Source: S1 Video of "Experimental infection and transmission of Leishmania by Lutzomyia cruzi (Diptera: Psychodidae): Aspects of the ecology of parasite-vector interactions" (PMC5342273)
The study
The authors let laboratory-reared (F1) Lu. cruzi females feed on dogs naturally infected with Leishmania infantum, or on hamsters infected with L. amazonensis. On the following days they dissect females that have died or been sedated, and examine the guts by light microscopy (400x) for flagellated parasites (promastigotes).

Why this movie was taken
It shows material dissected from a female of the L. infantum (dog) group, day 3 after the blood meal on the host. It is a single-panel, transmitted-light view in a round field with a black surround; no fluorescent marker is described, so colours report no label. The paper does not say which gut region is in view, nor explain the dark pointed bar entering from the right. No scale bar, clock or frame interval is given; many of the 1986 frames are repeats. The field may shift or refocus.

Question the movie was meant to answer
At day 3 after feeding, are flagellated parasites visible in the dissected gut, and if so where are they and do they move?

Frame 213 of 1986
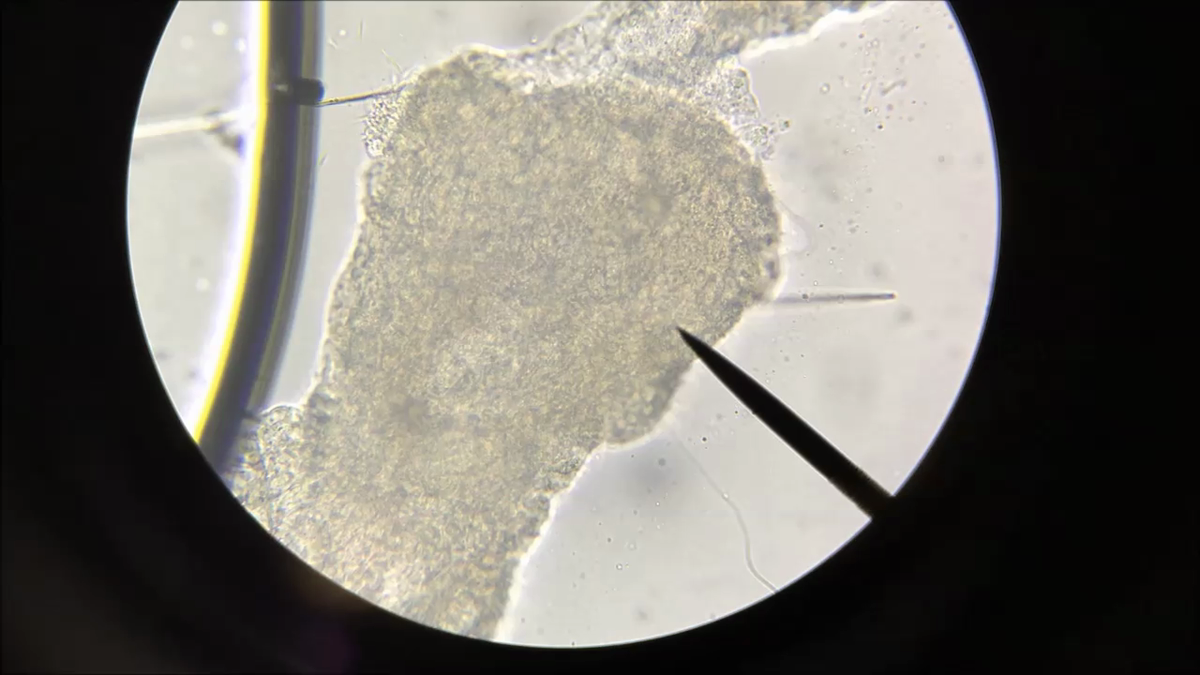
The system is a female sand fly's gut and the *Leishmania infantum* she took up from an infected dog; the authors' opening title calls this fly infected. In related sand flies, amastigotes ingested inside host macrophages become flagellated, dividing promastigotes within the blood meal, which the midgut wraps in a chitinous peritrophic matrix. About 48–72 hours after feeding, long promastigotes form and escape the matrix (PMC2935393), then anchor to the epithelium. Parasites that fail to escape or attach are lost when the remains are defecated. The flagellum beats at the front and pulls the cell along, so swimming bodies would show that living promastigotes have survived this far, though not that the fly can transmit.

Here the dissected tissue, probably midgut, forms a broad, dense, finely granular mass with looser, vesicle-like cells along its margins. No dark red blood bolus stands out, though the gut region is unknown. The fine, streaky texture inside could be epithelium, digested residue or packed parasites; a still frame cannot separate these. Plausible promastigotes already lie in the fluid: several slender bodies stand on or above the bristle at the tissue's upper corner, and one sliver lies in the narrow space between the tissue and a thick curved edge. The stiff spike and long wavy thread elsewhere are far too large, and are probably fly bristle and fibre or trachea. The test is whether the slender bodies, and the grain inside the mass, move by themselves.

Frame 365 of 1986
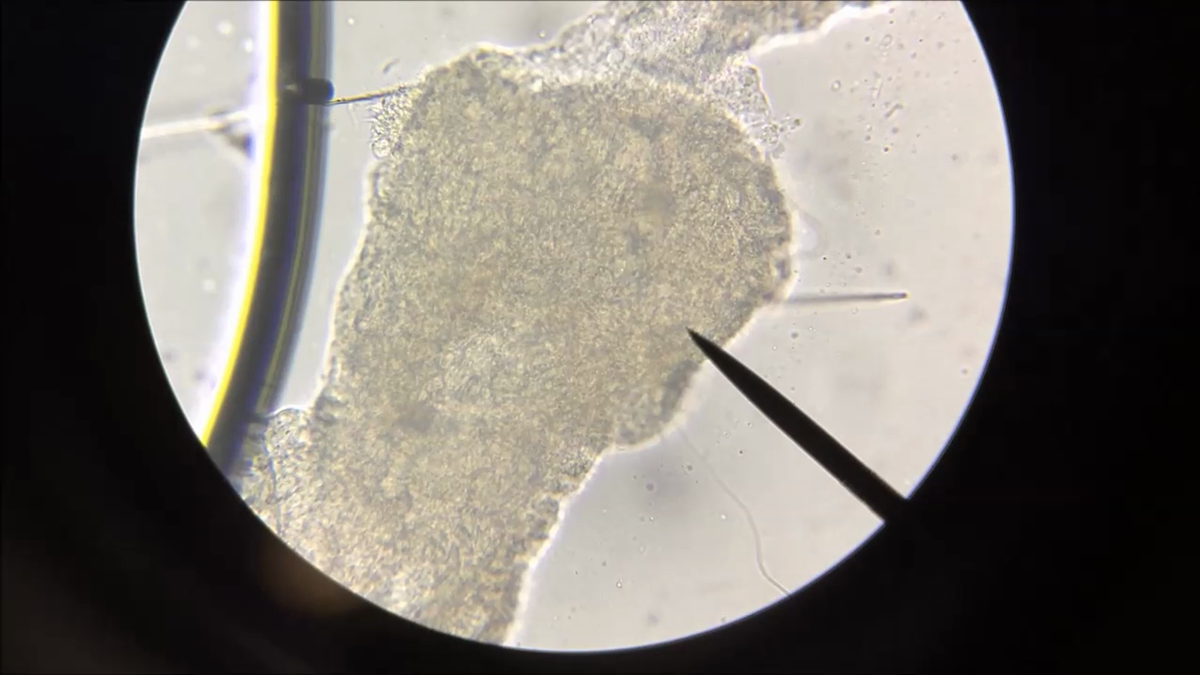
Living promastigotes are almost certainly swimming beside the gut's upper corner. Above the bristle, slender bodies pivot about one end, cross each other and part again within a few frames, and one bends into a shallow curve as it turns near the bristle's outer end. Others come away from the round marginal cells and travel down the narrow space beside the tissue. A bright round grain in the same fluid stays put throughout, so neither a current nor a shift of the field moves these bodies; flagella pulling them would, although no flagellum is resolved. Far from the corner the picture is different: tiny rounded grains slide slowly past the fixed spike in one direction, as loose debris in a slow current does.

The gut keeps its outline, so no contraction or emptying is visible. Inside the mass, the fine grain is rearranged within a few tens of frames while the larger dark patches, rim, spike and thread hold. Crowded parasites stirring in the lumen would do exactly this, and a focus shift alone should have altered the rim too. Promastigotes inside the gut are therefore likely, though no single one can be picked out there.

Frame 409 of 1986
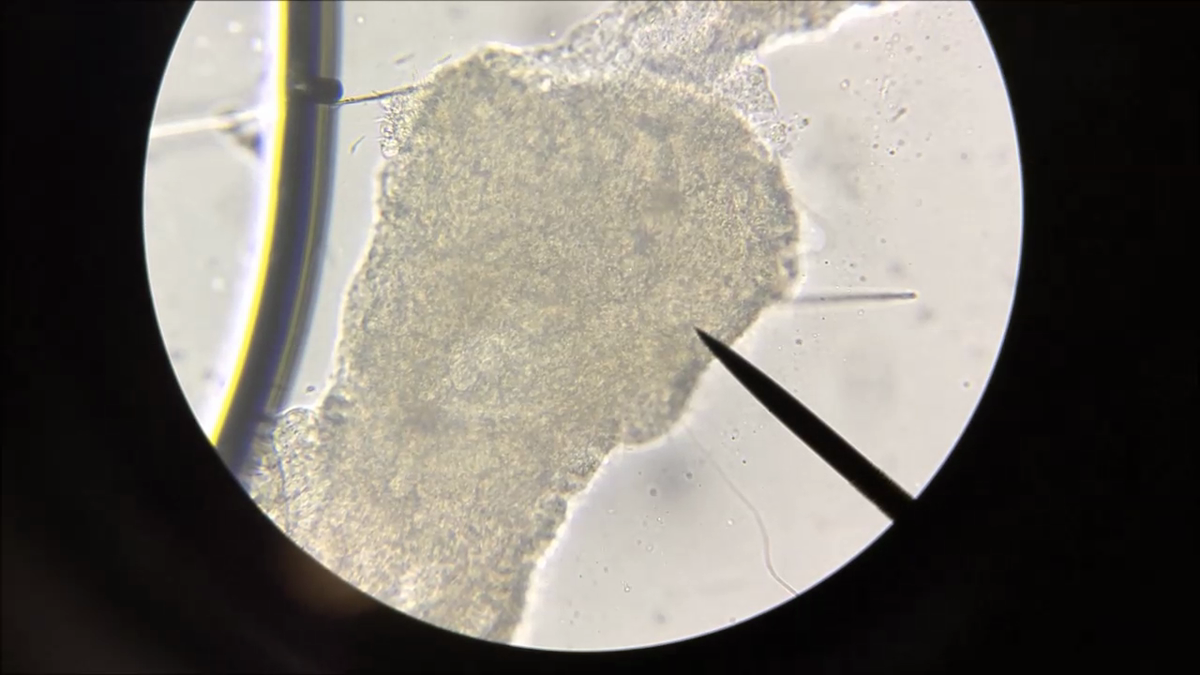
A promastigote leaves the gut's upper corner during this interval. Near the end, a dark, slender body emerges beside the round cells and moves out into the narrow space between the tissue and the thick curved edge, its blunt end leading and its thin end pointing back toward the gut. The flagellum of a promastigote pulls from the front, so the thin end may be the tapered rear of the cell; a flagellum ahead of it is not resolved. On the bristle, other slender bodies keep one end in place and swing through different angles, while an out-of-focus body hangs in the fluid above and only changes its tilt. The bright grain beside them does not move, so this is movement by the cells and not by the fluid.

The bodies probably spilled from the gut at dissection, since they come out of the loose, cell-lined corner. The tissue itself does not contract or empty. Its internal mottling keeps changing while the large dark patches stay, though focus also varies here.

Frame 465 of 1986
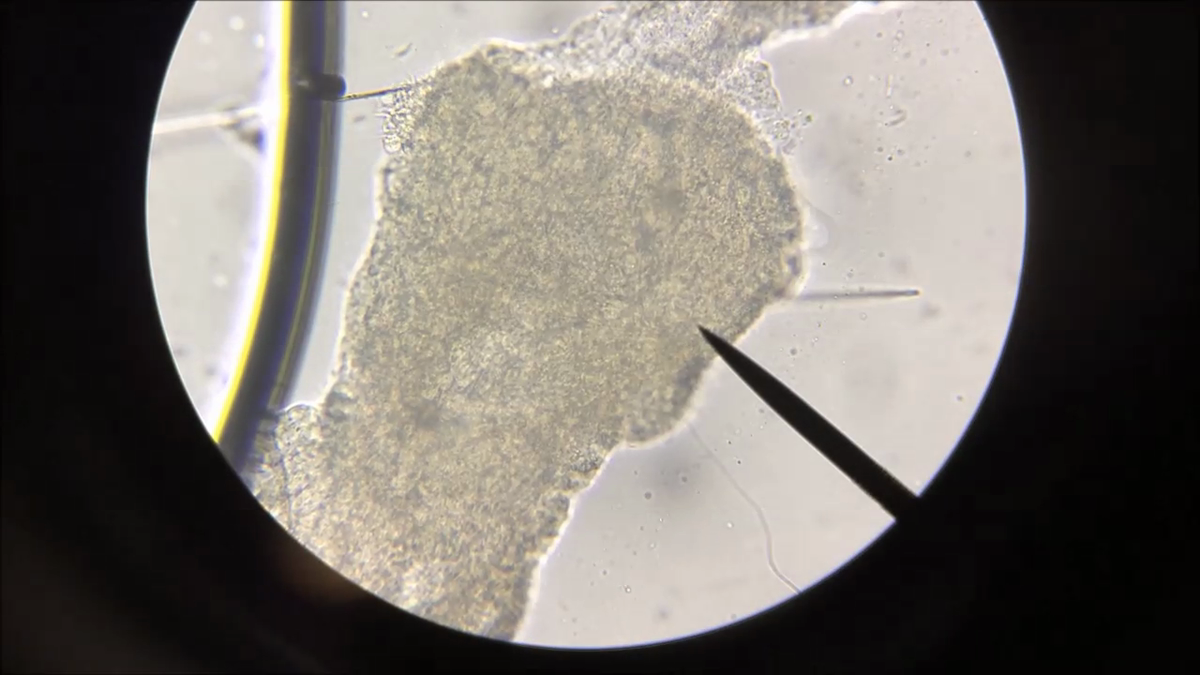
A single promastigote can now be followed as it swims. The slender body beside the round cells travels down the narrow space for about two of its own lengths, turning to run along it, and fades at the thick curved edge; the bright grain nearby hardly moves meanwhile. A second body slides out from beneath that edge, bends into a hook, then shortens to a dark, compact form nearer the corner, as a flexible cell turning end-on would. Bending and independent travel fit a cell pulled by a beating flagellum and exclude the slow current, although no flagellum is resolved.

In the open fluid beyond the tissue's rounded end, a thicker rod behaves differently. It stays straight and drifts slowly with the rounded grains; a dark grain coming to lie beside it makes the two look like a bent body. It could be an immobile parasite or debris.

The gut neither contracts nor empties. Its inner texture keeps rearranging, but the margins also change with focus, so this interval adds little about parasites inside.

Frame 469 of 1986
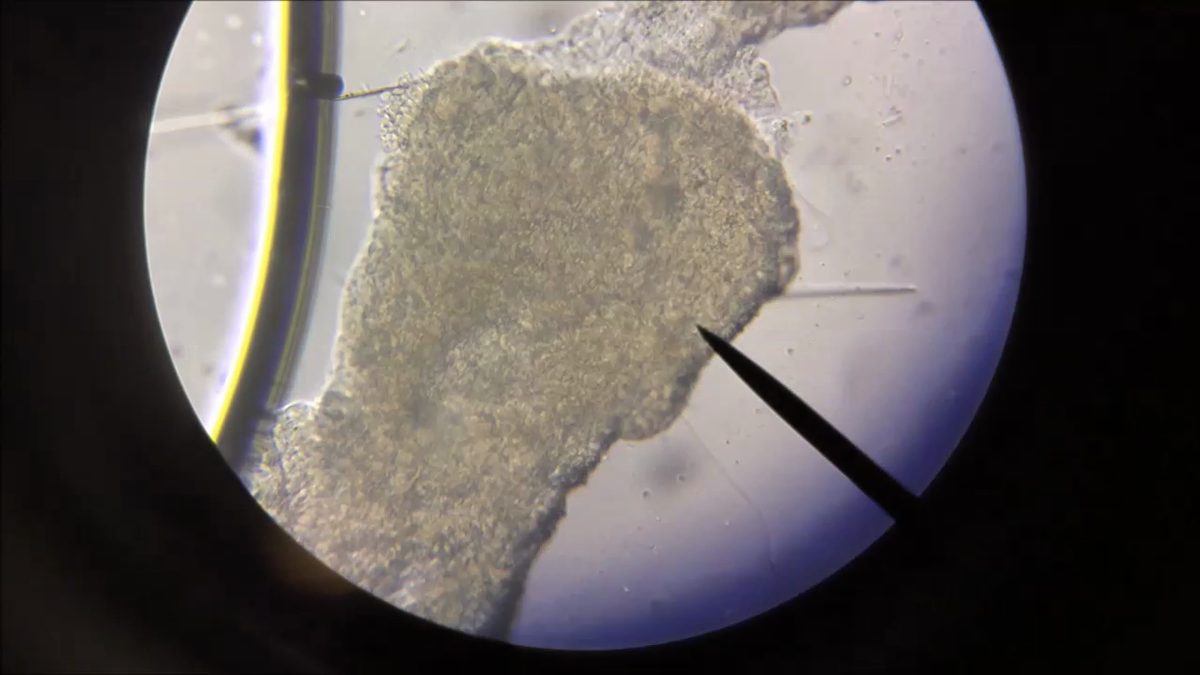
The gut preparation shows no clear biological change over these few frames: the tissue keeps its outline, neither contracting nor emptying, and the grains around it hold their arrangement. Light and focus shift across the whole field, so the darker margin and coarser, streakier interior cannot be read as parasites moving.

The compact, dark promastigote in the narrow space barely moves, and the slender bodies by the corner are harder to see for the same optical reason. The straight rod in the open fluid stays among the same grains with a dark grain beside it, like two short strokes; nothing in it flexes.

The dark bar stays fixed to the field edge while tissue and spike shift slightly together, so it is an eyepiece pointer. Its tip lies over the mass near the margin, perhaps where the observer saw parasites stirring, but no individual flagellated cell can be resolved there.

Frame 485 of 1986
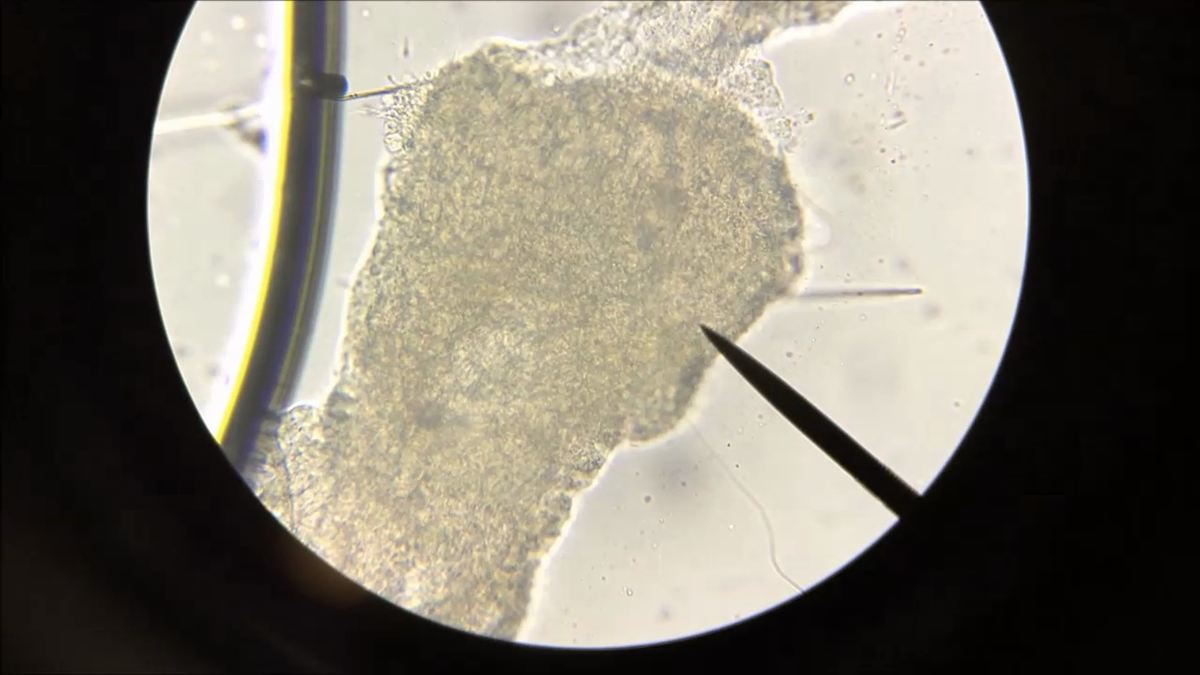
Promastigotes keep moving at the gut's upper corner through this spell of changing light. Slender bodies push out from the cell-lined margin into the narrow space, single at first and then several side by side by the end. Above the bristle, the dark body hanging in the fluid swings from a slanted to an upright position and shows a thin extension, the form expected of a promastigote with its flagellum, though the extension is not certainly one. The bright grain near it stays where it was. Crowding at this one spot suggests that the gut is torn or open here and that its contents are working their way out.

The tissue neither contracts nor empties. Its dark margin turns into a pale rim while outline and large dark patches hold, so that band was optical and not a layer of parasites or muscle. The softer interior texture cannot be read as parasites stirring or settling while focus changes. In the open fluid, slim pale bodies discernible among the grains do not move.

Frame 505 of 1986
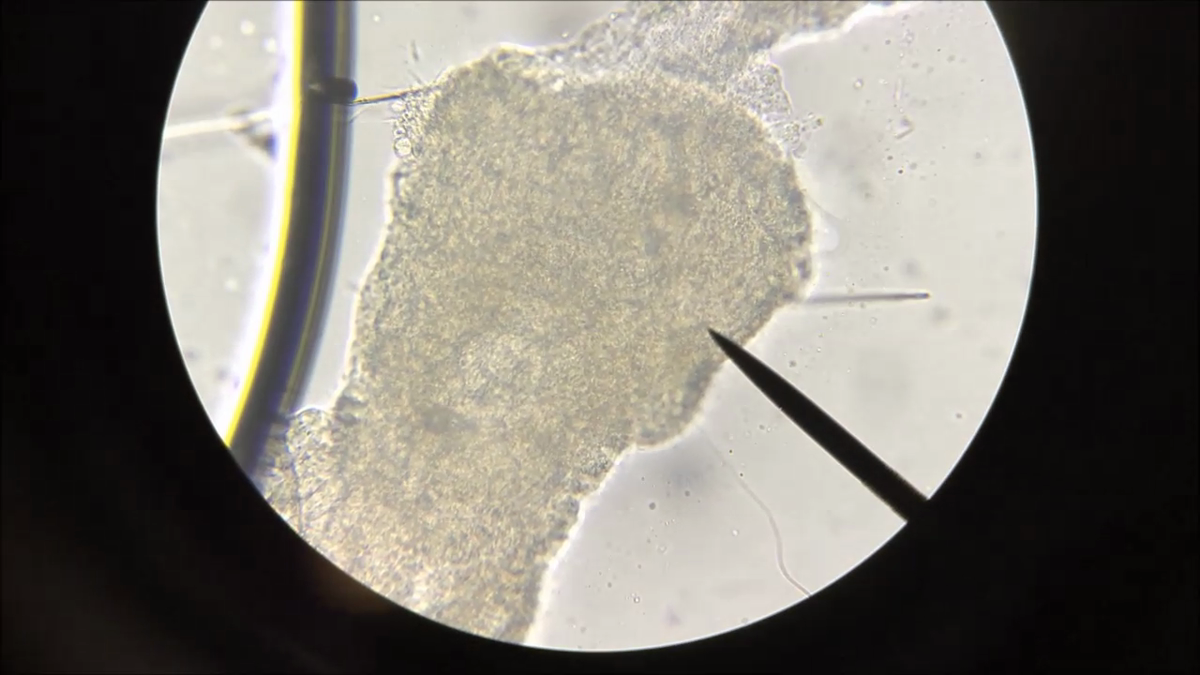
Promastigotes stream out of the gut's upper corner. Two pale, slender bodies lying side by side just outside the round marginal cells advance together across the narrow space until they reach the thick curved edge, and others appear above the bristle at changing angles. The bristle, the largest round cell and a bright grain in the fluid stay in place and in similar focus, so a current or focus change does not explain this; flagellar beating does, although no flagellum is resolved. The loose clump between bristle and round cell also rearranges from frame to frame, so much of it is probably packed parasites and not gut cells. They were presumably released at dissection and are leaving through the torn edge.

In the open fluid beyond the rounded end, the rod and the grain beside it keep their angle. The gut mass does not contract or empty. Its fine interior grain keeps changing while the rim holds, but no single parasite is resolved there.

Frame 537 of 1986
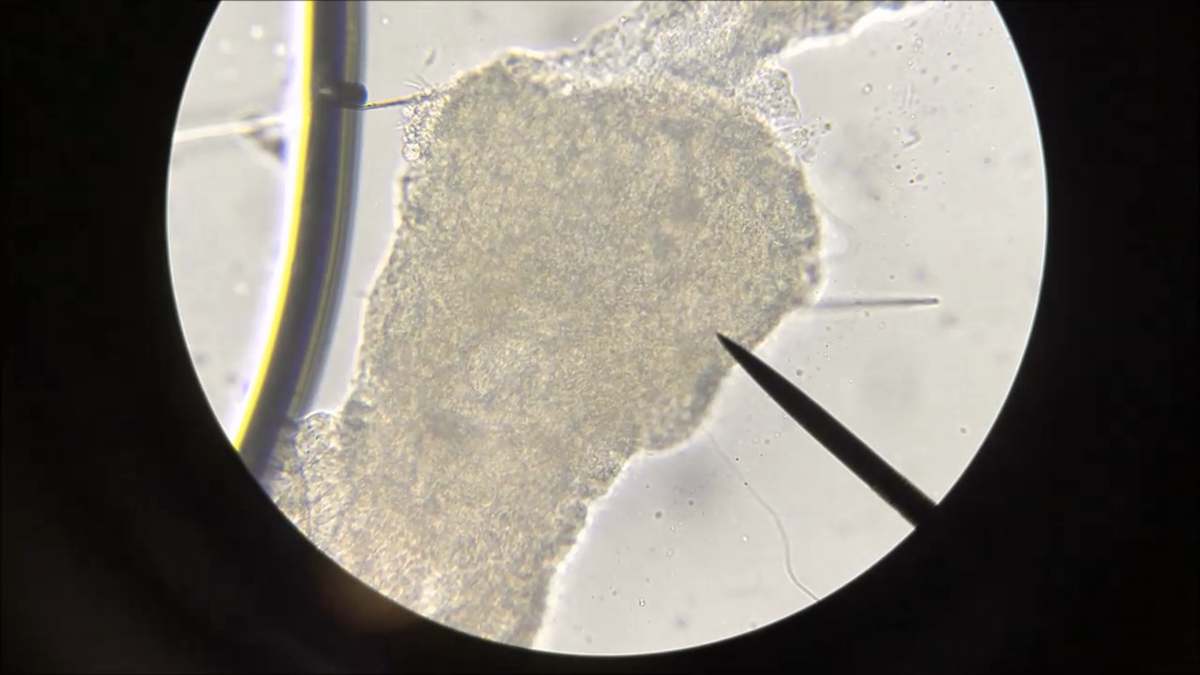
Promastigotes keep beating beside the gut's upper corner. Slender bodies project from the tissue edge around the bristle like a loose fan, each keeping one end near the bristle while the free end swings, and the bristle and the largest round cell hold still. The pale pair that had crossed below the bristle leaves the narrow space early on, and several bodies now stand above. Cells that pivot about one end are tethered or entangled there, perhaps by the flagellum. In other sand flies, promastigotes anchor to midgut epithelium by the flagellum, but attachment cannot be resolved here.

The dark body in the fluid just beyond the corner tips from upright to slanting while a nearby bright grain stays put; it turns without travelling. In the open fluid, the rod itself stays straight, and a grain lying against its end gives it a hooked look. The gut does not contract or empty. Its fine inner grain keeps rearranging behind a steady rim, but no parasite is resolved inside it.

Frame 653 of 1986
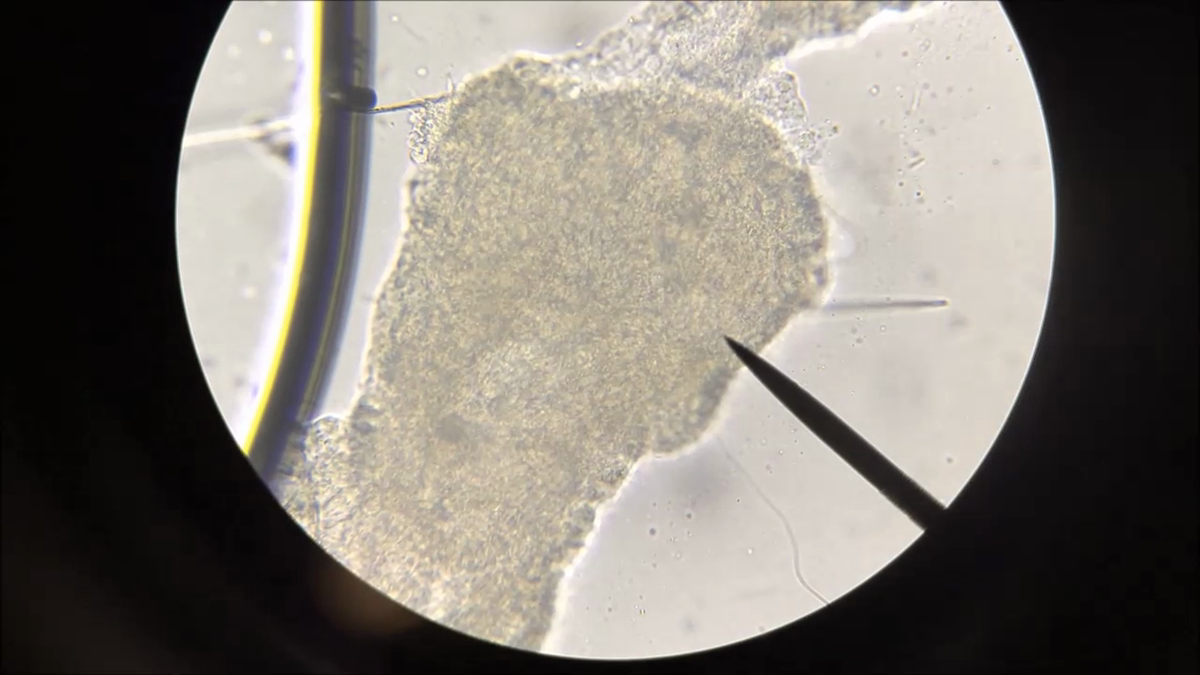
Promastigotes leave the gut's upper corner one after another during this interval. Midway, a pale slender body slips out beside the round cells, draws clear of them and crosses the narrow space to the thick curved edge, where it is lost. Soon afterwards several dark, curved bodies come away from the corner above the bristle and separate into the fluid. A bright grain in that fluid and the bristle stay in place, so these are cells swimming and not debris carried by a current; no flagellum is resolved. Later an out-of-focus body passes through the narrow space below the bristle. The fan around the bristle thins as cells depart, but short projections remain at the end, so the hold that kept some of them there is loose or temporary.

In the open fluid, the rod and its grain drift on slowly and do nothing of their own. The gut neither contracts nor empties; its fine interior grain keeps rearranging although the rim and large patches hold, as crowded parasites inside would cause. The whole-field shift is camera movement.

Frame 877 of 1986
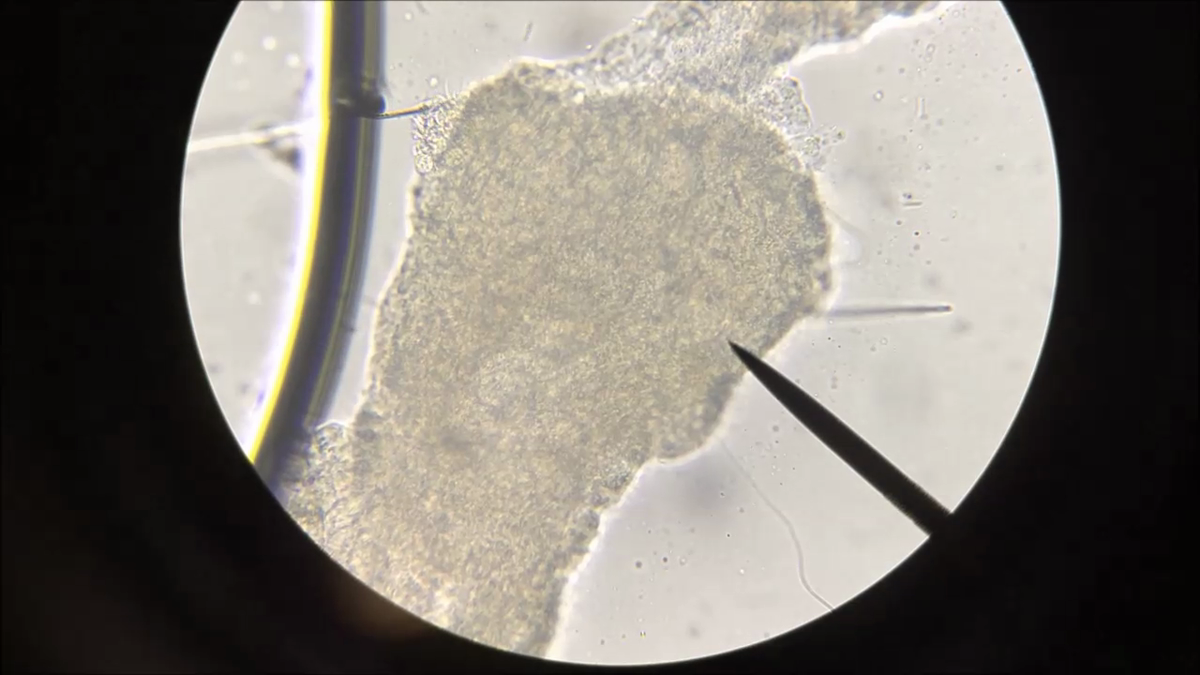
Promastigotes stay active at the gut's upper corner, and one gives the best view so far of a flagellated cell. A dark, curved body passes a round grain above the bristle and moves toward the thick curved edge with a faint, fine thread stretching ahead of it; a flagellum leads a swimming promastigote in just this way. Shortly after, another body leaves the round cells and descends the narrow space, and a pale one swims off through the fluid above. Later a single long body stands on the corner for many frames and sways about its base, then others gather beside it. The fringe is therefore renewed all the time by cells coming out, leaving or lingering.

In the open fluid, the rod turns slowly until it lies crosswise, with a short dark body beside it, and drifts with the grains; this is passive. The narrow space has lost about a quarter of its first width because the thick curved edge creeps toward the tissue. That edge is probably the rim of a bubble or of the drying fluid.

The gut neither contracts nor empties. Its fine grain keeps rearranging while the rim holds, which favours parasites stirring inside.

